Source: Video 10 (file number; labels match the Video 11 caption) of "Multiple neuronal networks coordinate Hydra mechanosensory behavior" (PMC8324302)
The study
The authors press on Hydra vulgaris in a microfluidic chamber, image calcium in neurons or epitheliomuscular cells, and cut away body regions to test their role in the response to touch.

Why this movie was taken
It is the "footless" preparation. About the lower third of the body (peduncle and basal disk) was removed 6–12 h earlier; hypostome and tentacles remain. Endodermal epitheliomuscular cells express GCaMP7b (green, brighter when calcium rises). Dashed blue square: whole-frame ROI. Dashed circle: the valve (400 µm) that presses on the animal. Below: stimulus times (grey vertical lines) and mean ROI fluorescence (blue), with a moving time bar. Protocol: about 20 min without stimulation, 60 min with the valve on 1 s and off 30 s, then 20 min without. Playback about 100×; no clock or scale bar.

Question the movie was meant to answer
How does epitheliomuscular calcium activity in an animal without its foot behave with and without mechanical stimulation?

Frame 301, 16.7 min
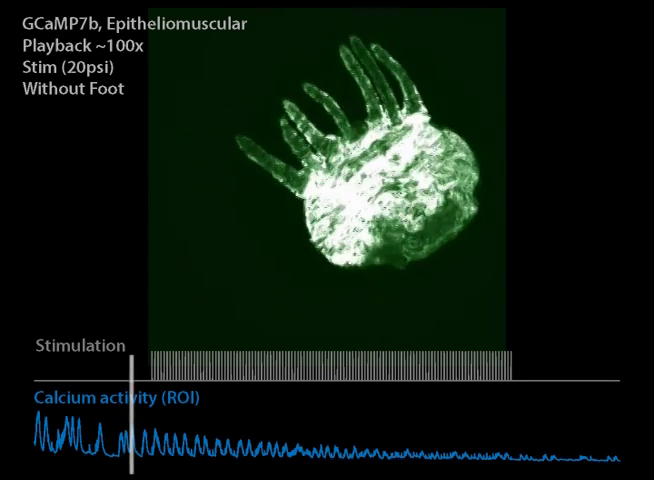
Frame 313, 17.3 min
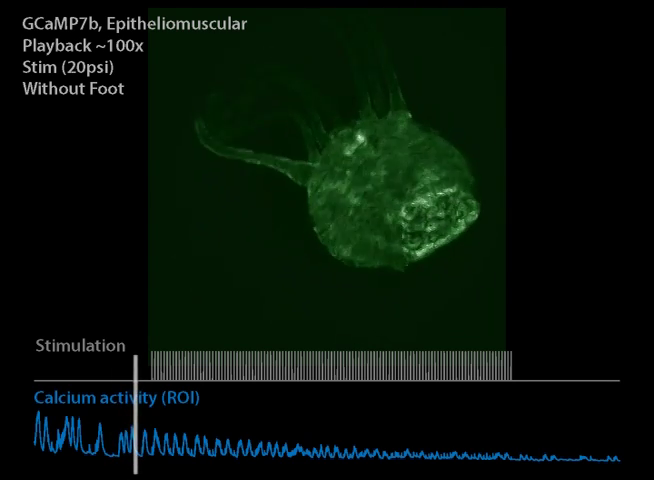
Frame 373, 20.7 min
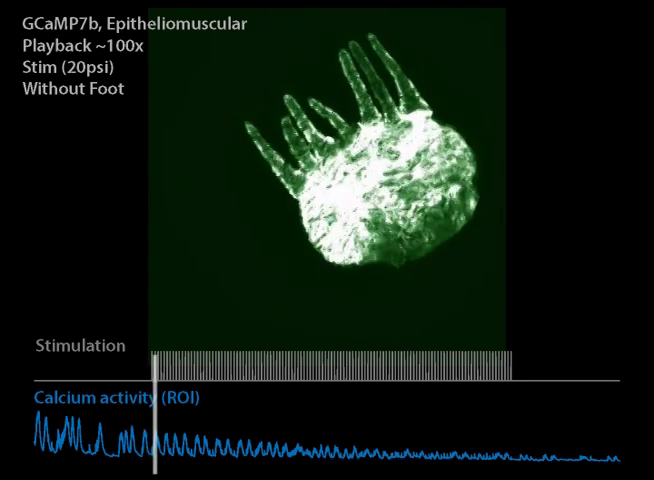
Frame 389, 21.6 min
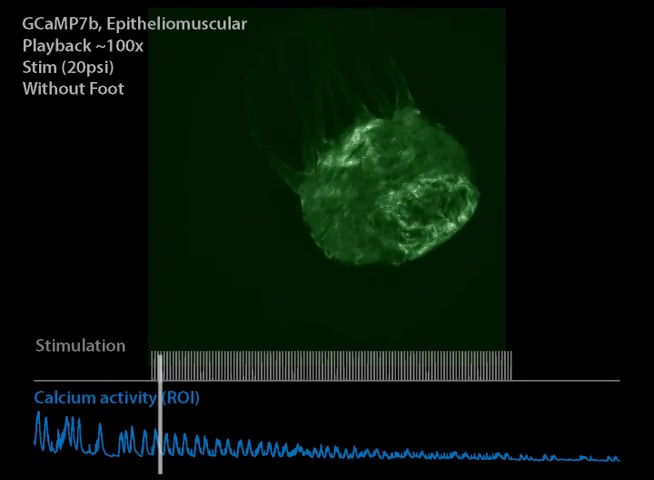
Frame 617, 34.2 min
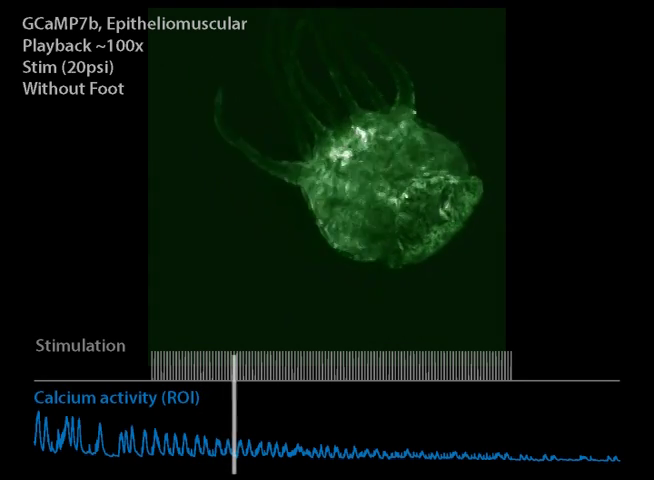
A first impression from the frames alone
The cut end progressively drops out of whole-body calcium bursts. Seen: the cut end rises with the column at 16.7 and 20.7 min, more weakly at 25.7-45.7, and stays flat from about 48 min while the flank still rises strongly. Established: gap junctions couple Hydra epithelial cells, so a burst should spread through intact endoderm. Inference: the wound domain loses coupling, responsive endoderm or reporter over tens of minutes. The unpressed footless animal reportedly shows a dark tip too, so touch is not required. Selective bleaching is less likely because its resting signal stays visible.

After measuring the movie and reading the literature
Cut end falls silent in muscle calcium bursts
In three Hydra that had each lost one end of the body, the tissue at the cut first joined the body-wide muscle calcium bursts and then, over roughly half an hour, mostly stopped responding, while the foot ends of two uncut animals kept responding; why this happens was not tested.

Not tested, and needed for any mechanism: cell survival, indicator content, coupling across the boundary, and dependence on light. None can be measured in these movies.

What is seen is regional loss of response. In the footless animal the cut end's rise per burst falls from 171 display units at 0.7 min to 88 at 16.7, 25 at 22.4 and 4-25 over 48-60 min, while the flank still rises by 58-139 over 49-58 min. In unclipped frames the end's gain on the mid-body falls from 0.66 to 0.03 by 50-60 min. The silent width grows from 8 to about 60-70 px (roughly 0.6 mm) by 30-40 min, then stalls. The reader's account holds, except that loss begins before frame 301 and before pressing, and a small response remains.

The same happens in 3 of 3 single-cut animals: two footless, one of them unpressed, and one headless at its presumed oral cut. It survives rotating the axis and changing the threshold (18 of 18 settings). Foot ends of 2 of 2 intact animals keep following the body. One rotated axis suggested otherwise, but it had caught caption pixels. The double-cut body column shows local loss that I cannot assign to a cut, and four other resection movies of this reporter were not opened. So the claim covers three animals, one per preparation and condition. Headless polarity is inferred from the foot lobe.

Some measurements cut against a simple front. Single bursts reach further; late gain partly recovers in the unpressed footless and headless animals (0.27 and 0.26); headless gain is non-monotonic. The main animal's cut end keeps a textured resting signal after it stops responding. Unrelated local activity also fades, which argues mildly against uncoupled but active cells, yet motion contaminates that measure.

I favour loss of responsive or indicator-bearing endoderm beside a stressed wound (about 50%), with uncoupling, local bleaching and geometry as live rivals. The authors shortened most resection runs because the chamber could worsen wounds, and attribute falling amplitude elsewhere to bleaching. Their whole-frame averages cannot show this; Fig 3a has an uncommented dark band in the headless animal. The nearest paper opened reports apoptosis at both wound types by 3 h. I found no report of the silent zone, in eight searches and keyword reading only. In practice, long whole-frame traces from cut animals partly measure shrinking responsive area.

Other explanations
1. Gap-junction uncoupling of surviving wound endoderm (about 22%). For: fairly sharp boundary, stall, persisting rest in the main animal; calcium-driven junction closure is known (abstracts only). Against: activity unrelated to the body also falls (residual SD 15 to 4-6, 31 to 3, 21 to 2-9). That test is weak: early residuals include motion, headless rises again to 6.5-9 at 60-80 min, and cells could be uncoupled and quiet. Coupling was not measured.
2. Bleaching or reporter loss greater at the cut (about 13%). For: the paper attributes falling amplitude to bleaching (Fig 2 supp 5); rest and response both fall in the unpressed footless and headless cut ends. Against: uniform bleaching would not lower the end-on-mid slope, and intact foot ends keep theirs (0.90-1.30; 1.3-1.75).
3. Geometry or focus: rotation, folding or an overlying unlabelled layer (about 13%). For: fold line and cap as the main animal settles. Against: three animals, three axis angles, nearly fixed tissue edge. Not excluded without depth imaging.
4. Display clipping, gain or scatter (about 2%): matched unclipped frames and the off-body box argue against it.
5. Touch is not required in 1 of 1 unpressed footless animal, and loss began before pressing in the main one; a contribution is not excluded.

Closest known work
PMC8324302 (source; passages and figures opened): same movies, bleaching and wound-stress caveats; no regional analysis found.
PMC8049744 (nearest outside paper; passages opened): oral- and aboral-facing Hydra wounds both show widespread apoptosis by 3 h. Same: injury effect at both kinds of cut. Differs: fixed times, staining, no calcium. Left as new: the time-resolved loss of calcium response at the cut during imaging at 6-12 h.
PMC11452936 (passages opened): calcium imaging of the regenerating aboral end, neurons only.
PMC7452734 (passages opened): muscle calcium in Hydra, environmental conditions; no cut-end drop-out in passages read.
PMC11925399 (passages opened): epithelial cells of both layers excitable; no silent domain in passages read.
PMC11432632, PMC10815820 (abstracts only): calcium/calmodulin gap-junction gating, not Hydra.

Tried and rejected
DF/F0 as main measure (flank rest near zero, early clipping). Clipping-only. Off-axis widening in pressed intact animal: caption overlay error. Axes were chosen after viewing response maps, so rotated axes were tested. Absolute resting trends in the main movie: display and printed trace disagree (trace peaks 38 to 5 px with falling baseline, shown baseline slightly rising). Body-column sectors: local loss seen, unassignable. An uncut oral-end control matched to the headless cut is imperfect: the intact axes start inside the head region, and tissue there moves.

